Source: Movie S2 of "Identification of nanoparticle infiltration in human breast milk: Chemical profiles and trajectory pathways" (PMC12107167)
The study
The authors analyse particles in human breast milk samples, then give labelled silica (SiO2) nanoparticles to female ICR mice by mouth or airway and study how such particles behave around the blood-milk barrier.

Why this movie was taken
It is the live view of the mammary gland of a lactating mouse given fluorescein-labelled (FITC) SiO2 nanoparticles into the stomach (14 mg/kg in the methods; the text sometimes calls the particles FITC-SiO2@Au, so the exact version is unsure). The mouse is anaesthetised, the fourth mammary fat pad is exposed by an incision, and the tissue is filmed by intravital confocal microscopy. Evans Blue was injected into the tail vein for vascular contrast. Colours are not stated for this movie; green is presumably FITC and red presumably Evans Blue. Single panel. The printed label AL means alveolar lumen, where milk is stored. Frame interval, time after dosing and scale are not given for the movie; no clock or scale bar is seen in the two frames checked.

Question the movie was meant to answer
Where in the mammary gland tissue is the nanoparticle signal found, and does its position or amount change over time?

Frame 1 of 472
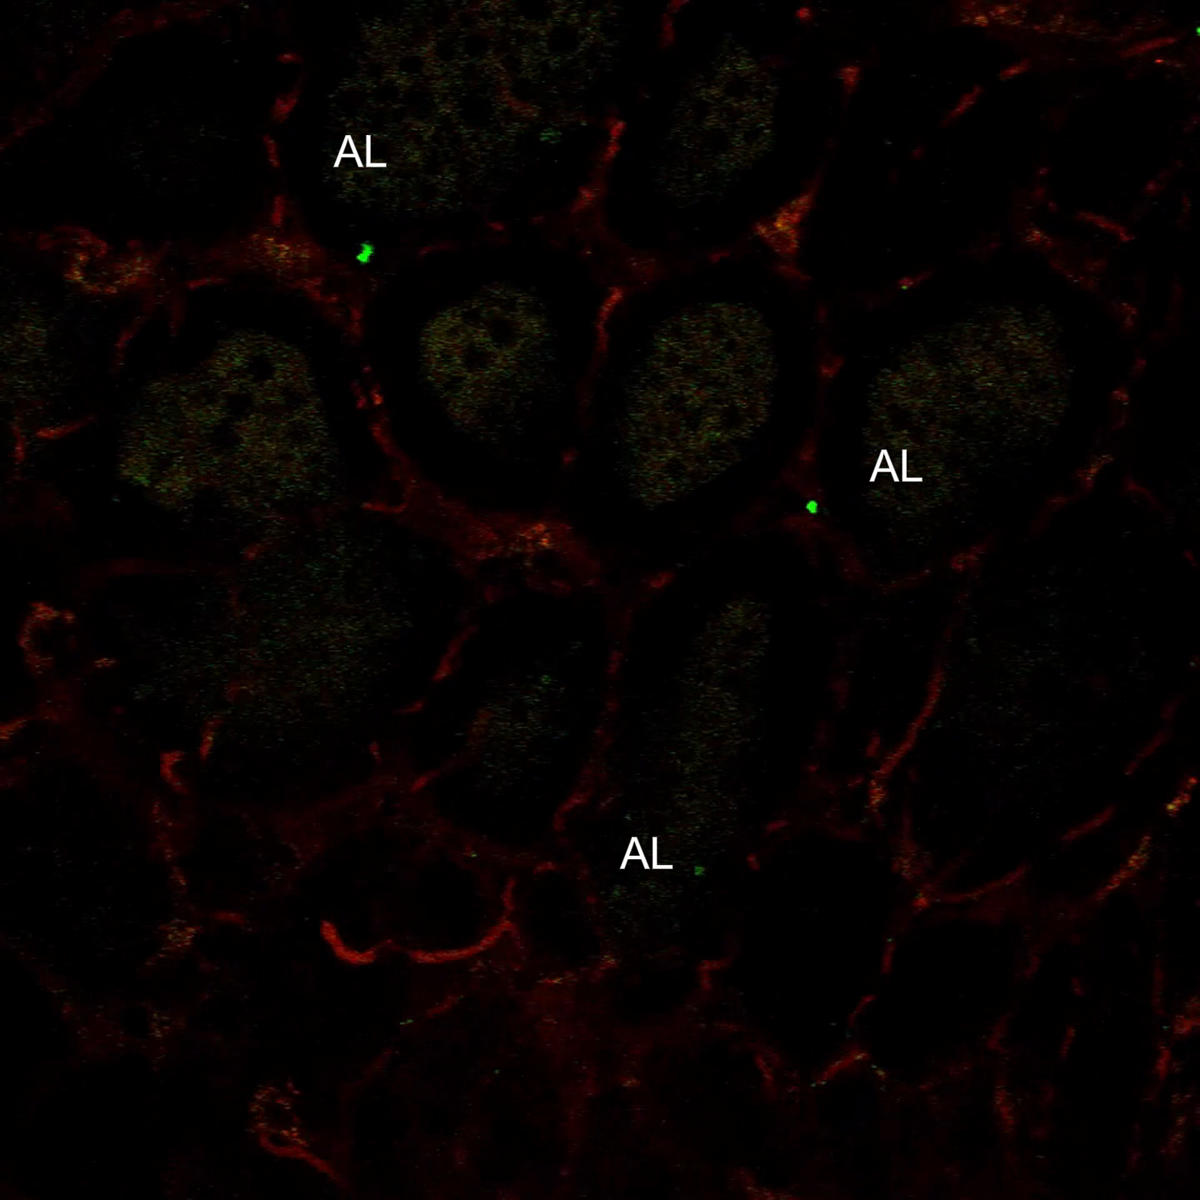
This is a lactating mammary gland, where each alveolus is a single layer of secretory epithelium around a milk-filled lumen, wrapped in contractile myoepithelial cells and a capillary mesh. The epithelium draws nutrients from blood and secretes milk protein, lactose and fat apically; in established lactation, its tight junctions are known to restrict leakage between cells. A particle given by mouth must therefore cross the gut, reach the gland, probably by blood, then leave the capillary and pass through or between epithelial cells to enter milk. The experiment asks how far along that path it gets.

The alveoli look full and intact. Evans Blue, which binds plasma albumin, outlines capillaries in the septa, with a fainter haze suggesting some dye in the interstitium. The unlabelled epithelium forms a dark rim around each lumen, and round voids in the milk are probably fat globules, which exclude signal.

Two compact, intense FITC spots lie at the alveolar margins near the septa, presumably particle clusters, free or inside cells; one frame cannot place them on either side of the epithelium. The lumens glow faintly in both channels, so milk autofluorescence or bleed-through could explain this as well as dispersed particles. Grainy septal patches, also in both channels, may be autofluorescent stromal cells such as macrophages.

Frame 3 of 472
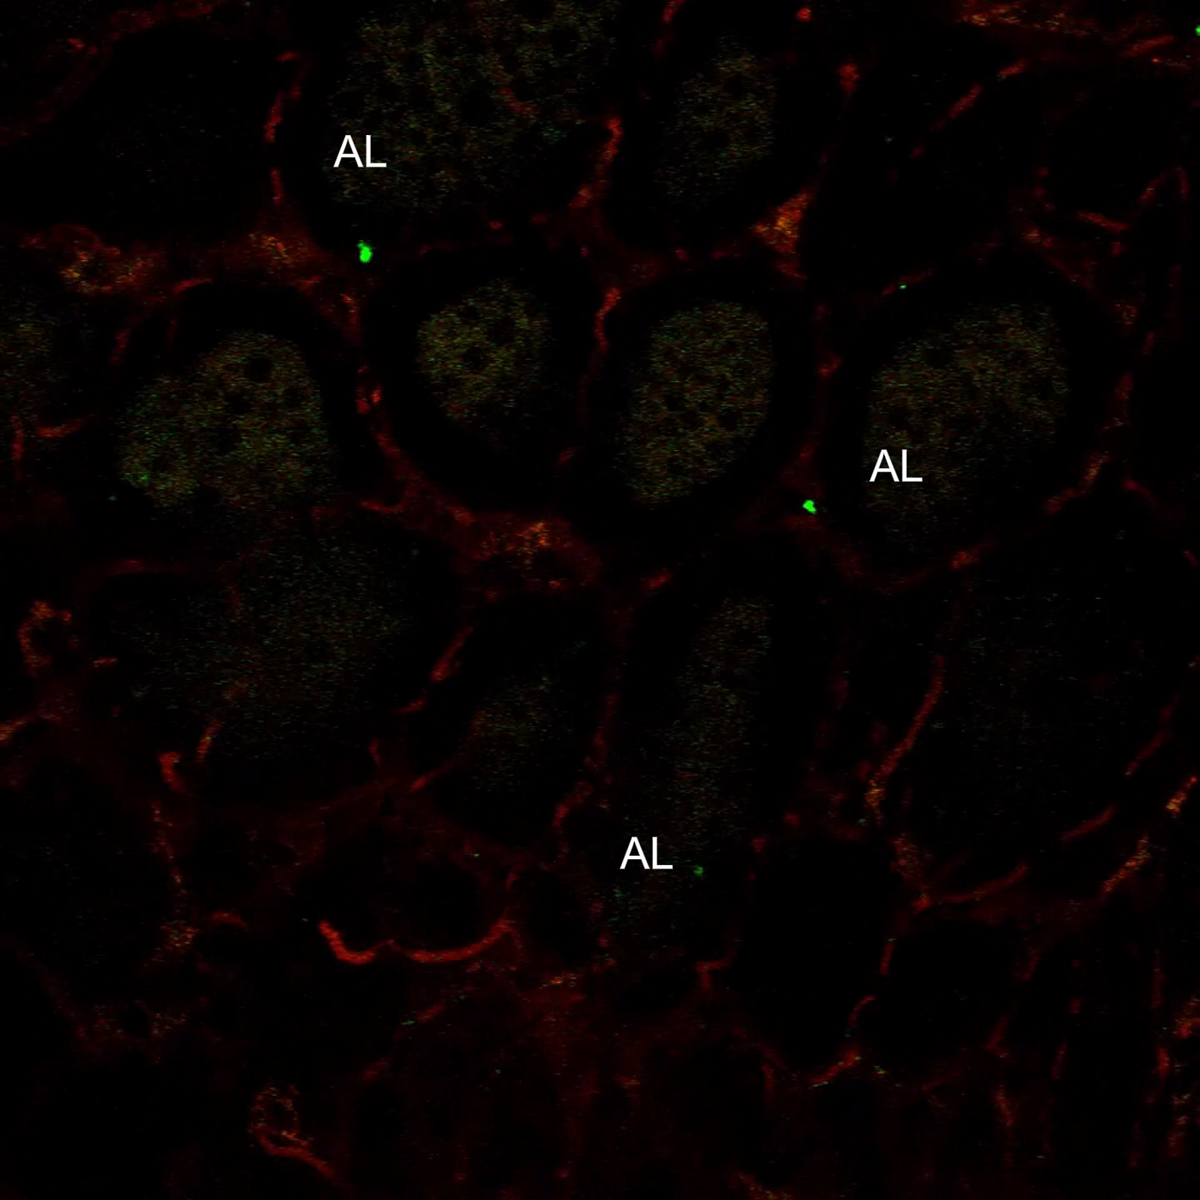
The gland holds steady, and neither bright FITC cluster makes a resolvable move toward milk. Both stay at the alveolar margins while changing outline slightly. A small slip in the optical section from breathing or pulse could do this, as could jostling within a cell or vessel; the lumen edges also shift slightly, favouring the first. Particles carried freely in flowing blood would probably have left the spot, so these clusters are more likely lodged in a vessel, stuck to its wall, taken up by a cell or held in tissue, although the unknown frame interval limits that inference.

The capillary beside the uppermost labelled alveolus changes its pattern of Evans Blue-filled segments and gaps. Passing blood cells, which exclude the plasma dye, could do this, but so could the slight focus change. The larger fat-globule voids keep nearly the same arrangement, so the milk shows no sign of being ejected. Fainter FITC specks come and go near the lumens, too weakly to count as transport.

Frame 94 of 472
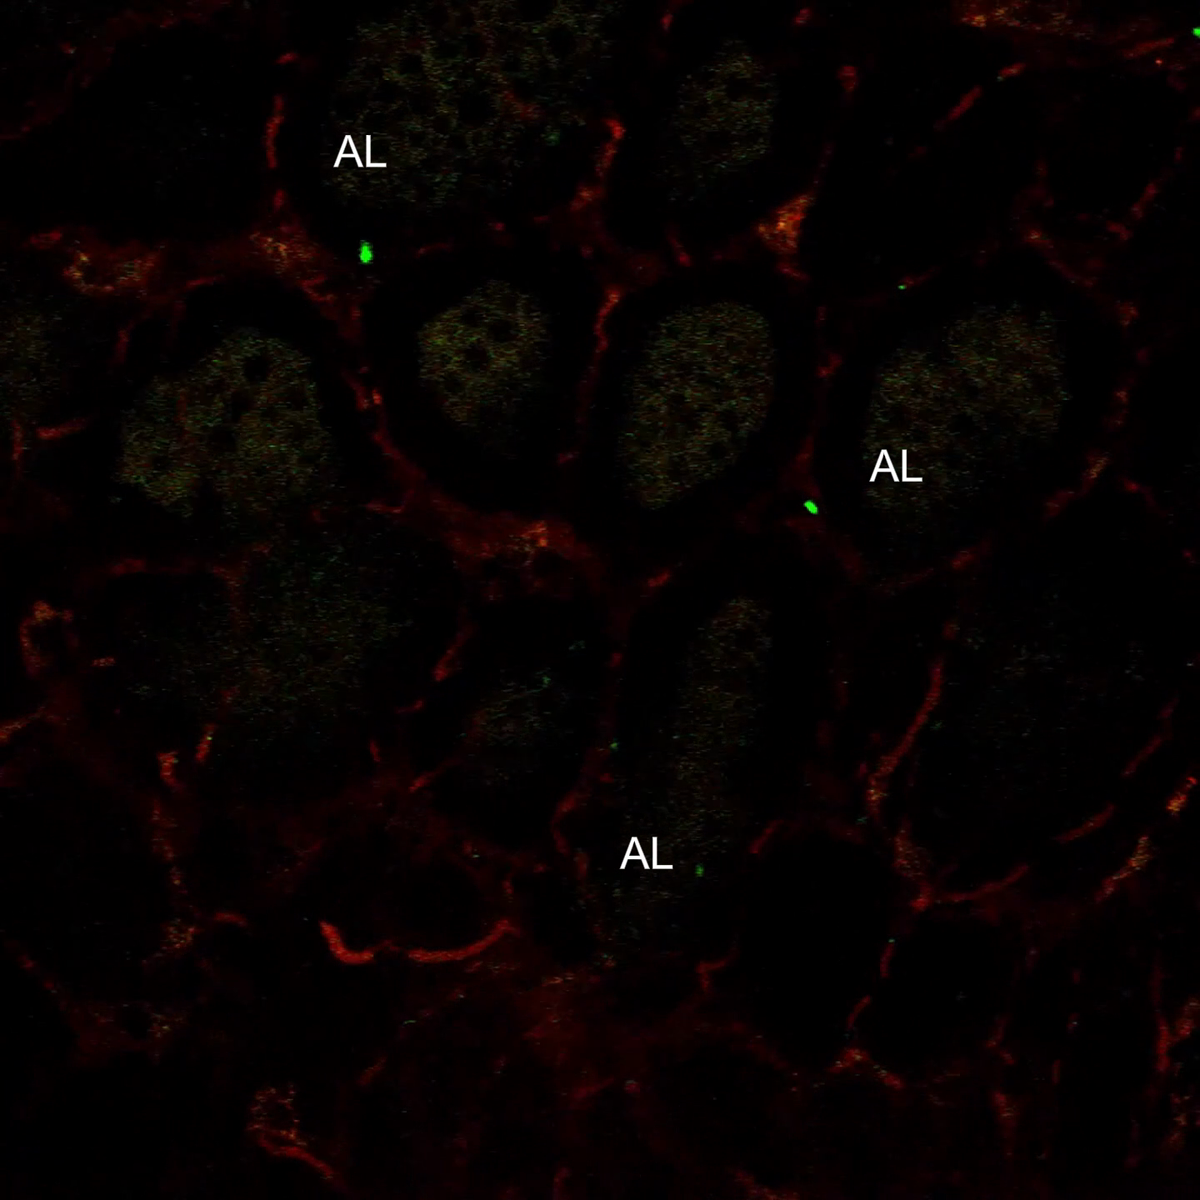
The gland is now transporting one small FITC particle body while holding its two large clusters. A compact speck appears in the septal capillary left of the lowest labelled alveolus and moves along it by roughly half a lumen's width, measured against the tissue around it. It then slows near a bend in the septum and ends at the capillary's edge facing that alveolus. Depth change could make it brighten or fade, but cannot carry it past its neighbours, so this is real movement, either in capillary blood or with a cell moving along the vessel. Its small steps fit slow capillary flow, or a rolling or crawling cell, but the unknown frame interval prevents a choice.

The two large clusters travel only with the neighbouring capillaries and lumens through one swing of the tissue, which is probably breathing moving it through the optical section. This supports lodging or uptake. Fainter specks by the lowest labelled lumen and in the septum above the right-hand labelled alveolus also keep their places.

Milk FITC rises and falls only with that swing and in both channels, Evans Blue haze does not clearly spread, and the alveoli stay full. No crossing into milk is seen; slow transfer, or transfer below detection, remains possible.

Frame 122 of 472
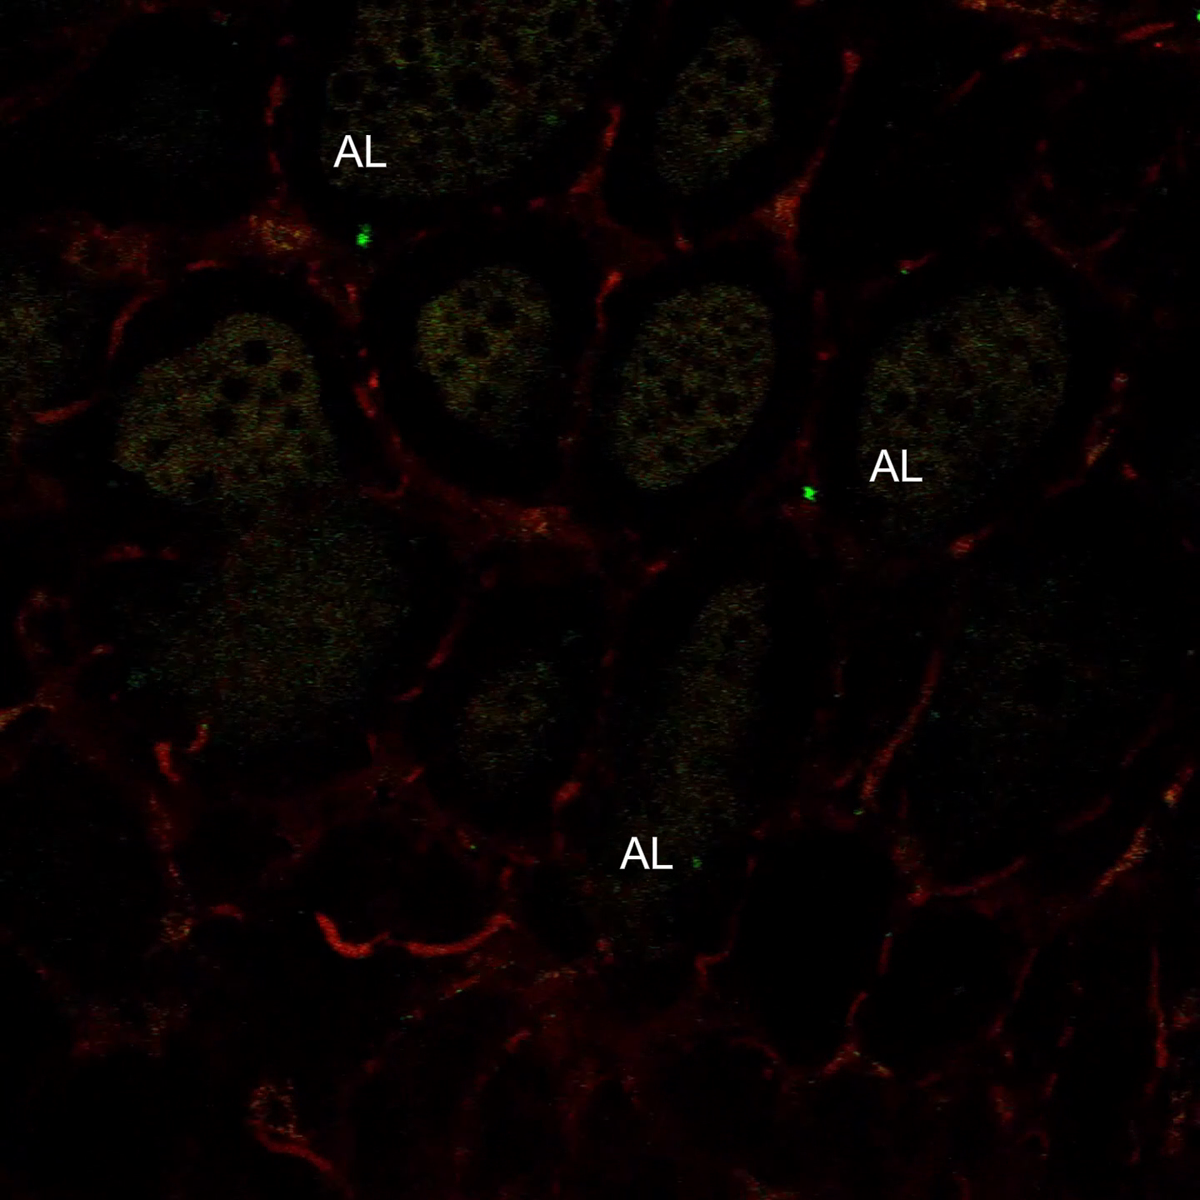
The travelling FITC speck now leaves the visible outline of its capillary. It moves from the septum left of the lowest labelled alveolus into the dark epithelial rim facing that lumen, in small, similar steps along one line, while the capillary beside it stays put. It then dims as the tissue swings to a depth that shows more milk. A capillary branch running over the alveolus outside the section could carry it this way, as could a cell moving beneath or within the epithelium. A speck over the epithelium in one section is not shown to be inside it.

Both large clusters remain at the alveolar margins and shift with the capillaries and lumens, as expected of retained material. The specks by the lowest labelled lumen and above the right-hand labelled alveolus also persist.

Several lumens look broader and their milk brighter, with sharper fat-globule voids. Milk secretion is an unlikely cause, because the glow rises and begins to fall within one swing and changes in both channels together. The section is probably cutting lumens nearer their middle. This brighter milk is therefore not evidence of particle entry, and Evans Blue shows no sustained spread into the lumens.

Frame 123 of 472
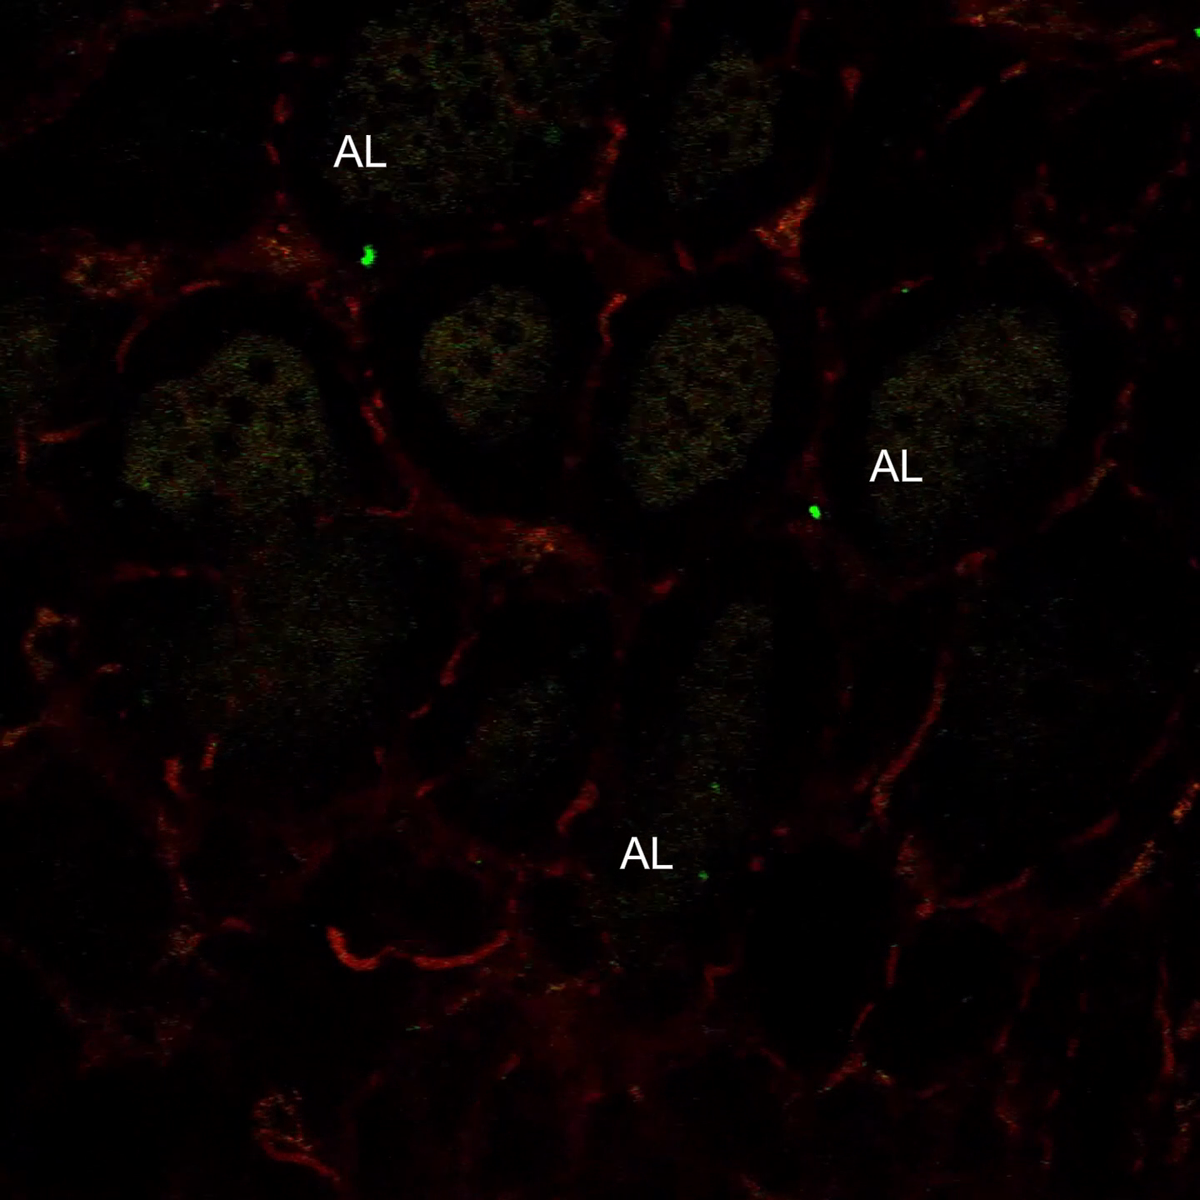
The gland swings back through depth, and an FITC speck comes into view over the lowest labelled lumen, above the persistent one. It lies ahead on the line taken by the speck that left the septal capillary, at a distance that fits the same steady progress, so it is probably the same travelling body. It becomes clear just as the section moves away from milk and toward the alveolar wall. That favours a place in or over the wall, such as a capillary crossing the alveolus, above a place in the milk, though one image cannot settle its depth.

Both large FITC clusters shift with the neighbouring capillaries and lumens, keeping their places at the alveolar margins. They become brighter and more compact while the milk dims in both channels and its fat-globule voids lose contrast. These opposite changes in one step fit a change in depth, bringing the clusters nearer focus and the lumens further from it, better than particle accumulation or milk removal.

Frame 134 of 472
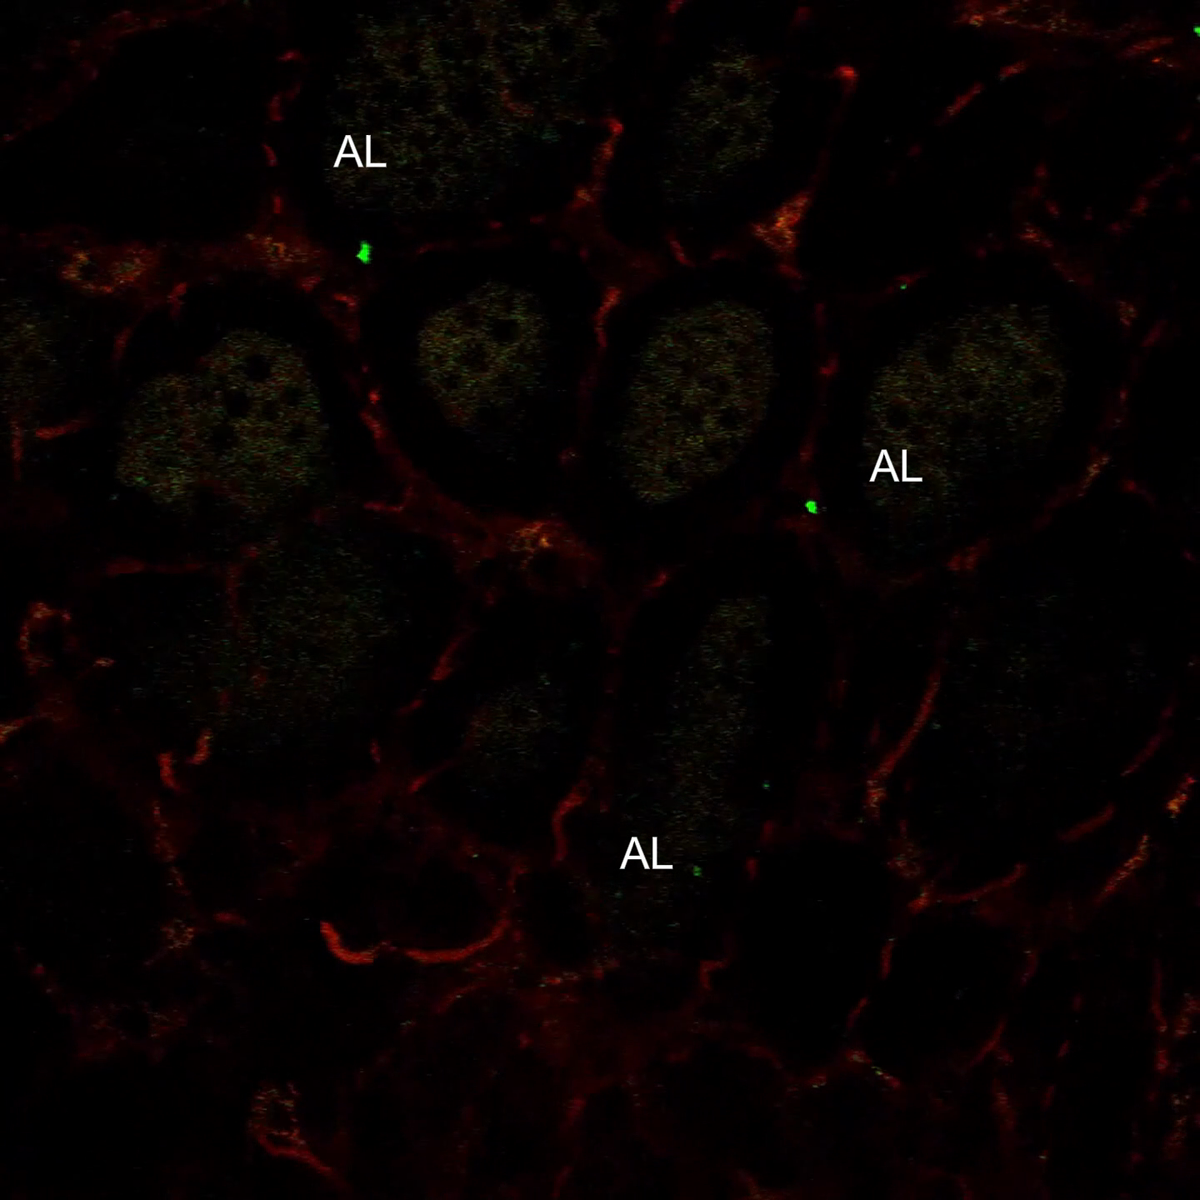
The travelling FITC speck goes on across the lowest labelled alveolus and comes out on its far side. Over successive images it moves in steps of similar size over the lumen, reaches its edge and then the dark rim beyond, close to the opposite septum. With its earlier course it has crossed the alveolus's whole outline, from the septum on one side nearly to that on the other. The alveolus and the persistent speck below it stay in place, so the section's movement does not explain this.

Passage through the milk is unlikely, since nothing suggests that stored milk is flowing across the alveolus and the speck does not slow at either margin. A capillary crossing the alveolar face just outside the section, or a cell crawling along its wall, fits better. Transport across an alveolus therefore need not mean entry into it.

Both large clusters keep their places beside the same capillaries, consistent with retention. The capillary left of the lowest labelled alveolus shows a longer Evans Blue-filled stretch, which depth or plasma filling could explain. Evans Blue shows no clear new leakage into the lumens.

